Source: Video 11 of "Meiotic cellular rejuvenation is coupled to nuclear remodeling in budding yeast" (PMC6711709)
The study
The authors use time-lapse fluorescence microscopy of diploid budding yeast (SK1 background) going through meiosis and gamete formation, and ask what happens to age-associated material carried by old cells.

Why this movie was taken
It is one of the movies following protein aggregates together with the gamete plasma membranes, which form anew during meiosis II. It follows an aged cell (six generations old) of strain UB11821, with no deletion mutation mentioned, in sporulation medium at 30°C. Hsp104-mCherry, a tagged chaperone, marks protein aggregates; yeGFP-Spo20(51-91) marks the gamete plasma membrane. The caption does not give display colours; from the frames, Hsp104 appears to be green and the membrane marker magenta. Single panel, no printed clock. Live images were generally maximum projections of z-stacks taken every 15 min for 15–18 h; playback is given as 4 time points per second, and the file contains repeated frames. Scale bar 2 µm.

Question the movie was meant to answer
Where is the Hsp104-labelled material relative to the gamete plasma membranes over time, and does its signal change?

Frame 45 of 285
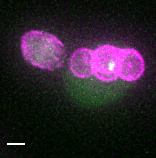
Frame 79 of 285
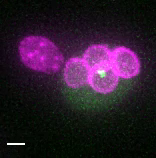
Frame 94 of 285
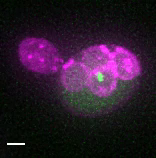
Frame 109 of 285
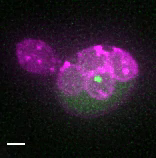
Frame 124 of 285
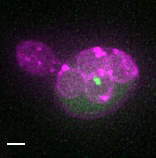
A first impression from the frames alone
An age-associated aggregate is apparently packaged into one gamete and outlives the mother's breakdown. Seen: the single Hsp104 focus lies over the middle gametes once the sacs round, then within one gamete's Spo20 rim from 150, near its centre by 218. It stays bright through the probable lysis (145-150) and the later collapse (251-257), when it sits in that gamete's dark interior with little maternal material over it. It also moves with that gamete at 169-184. Established: in aged yeast such aggregates are usually left outside the gametes and lost at lysis. Inference: this one escaped exclusion and was protected by a gamete membrane, so elimination depends on location, not on the aggregate being unstable. One spore would then inherit age-associated material and its three sisters would not. A resistant aggregate stuck above or below the gamete is not fully excluded.

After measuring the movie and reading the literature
Rare spore keeps the mother's aged protein clump
In this one old yeast cell a protein clump that is normally left outside the spores and destroyed ends up within the outline of one of the four spores and is still there at the end of the film, which is exactly what the authors published this movie to show.

Two tests are missing. No z-stack exists here to show membrane above and below the clump, and nothing tests whether the spore membrane causes its survival. One test came out against the first reader: the clump was not shown to move with its spore. With rings found independently of the clump, step correlations are -0.11 and 0.31, and slow drift matches a sister spore just as well.

The main observation nevertheless holds, for one cell. Old yeast cells carry a clump of damaged protein marked by Hsp104, normally left outside the four new spore membranes and destroyed when the mother's vacuole bursts. Here the clump is present in 38 of 38 distinct images. At sac elongation it sits at the mouths between the sacs. Once the sacs round up, it lies inside one membrane ring in 16 of 16 sampled images, whereas the same blind test on the excluded clump of Video 10 gives 0 of 7. The mother's breakdown, inferred from sudden loss of bright membrane marker, is followed by 19 images, about 270 minutes, with the clump still present. After the late collapse it lies over the dark spore interior. Its signal falls to 65% of the start, with no bleaching reference.

Controls disagree with the main cell as they should: in 3 of 3 other Hsp104 movies the clump is lost. In Video 10 loss and membrane-marker collapse fall in the same interval. In Video 13 fading begins two images before the vacuole signal drops, consistent with the paper's data for 100 cells: 48% cleared 15 minutes before lysis, 99% at lysis and 100% by 75 minutes after. I withdraw Video 1 as evidence about overlap, since its clump had left the nucleus before it vanished.

The best explanation is a rare failure of exclusion. Enclosure is about 92% likely; shielding from proteases is about 80% likely, because only one inherited clump is known. Overlap in projection, or an intrinsically resistant clump, remains possible.

None of this is new. The paper titles the movie 'Protein aggregates inherited by developing gametes are not eliminated', shows the cell in Figure 6D, counts it as one of several hundred gametes, notes that it persisted after maturation and suggests that elimination depends on prior exclusion. The first reader independently recovered a published result. Only the carrier spore's later lifespan was not found in the passages read, and this movie cannot supply it.

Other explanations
1) Projection overlap: focus above or below the gamete. For: no z-data, and co-movement failed. Against: 16 of 16 inside one ring, over the dark lumen after collapse, and survival far beyond the excluded range. About 5%. I withdraw an earlier argument from Video 1: its focus overlaps a nucleus only up to frame 146 and is 4-6 px off it in the last four images before loss, and that movie has no membrane marker, so it does not show that overlapping foci are destroyed.
2) Unusually resistant aggregate outside the gamete. For: single case. Against: 100 of 100 excluded aggregates cleared by 75 min after lysis, plus location. About 3%.
3) Vacuole did not lyse in this cell. Not directly testable (no vacuole marker). Against: same abrupt membrane-marker loss and later collapse as Video 10. Under 2% as the reason the observation is wrong; within the 20% doubt on shielding.
4) Display artefact (repeats, saturation, bleed-through). Against: 38 of 38 unique images and the separate Hsp104 panel of Fig 6D. Negligible.
5) Aggregate intrinsically more stable than others, so that it would have survived anywhere. Not excluded by one case; part of the 20% doubt.

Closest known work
Nearest: PMC6711709 (the source, opened): same cell, same observation, same inference. Left as new: nothing biological; only the per-frame measurements.
PMC7529410 (opened at passages): nucleoporin sequestration and ESCRT-III in yeast meiosis, cites King et al. for aggregates; no inherited aggregate in the passages read.
PMC13720134 (opened at passages): gamete lifespan profiling, mentions that autophagy inhibition prevents clearance of Hsp104 foci; no tracking of an aggregate into one spore in the passages read.
PMC4635334 (not opened, abstract opening only): single age-related aggregate inherited asymmetrically in mitosis.

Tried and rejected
Co-movement as evidence of enclosure: failed with blind rings and no better than a sister gamete; the earlier positive fit was seeded at the focus. Video 1 as proof that overlap does not protect: withdrawn. Intensity loss as dissolution: no bleaching reference and some clipped pixels. Ring fits at frames 94-139: unreliable. Second inherited aggregate in Videos 1, 10, 13: none.

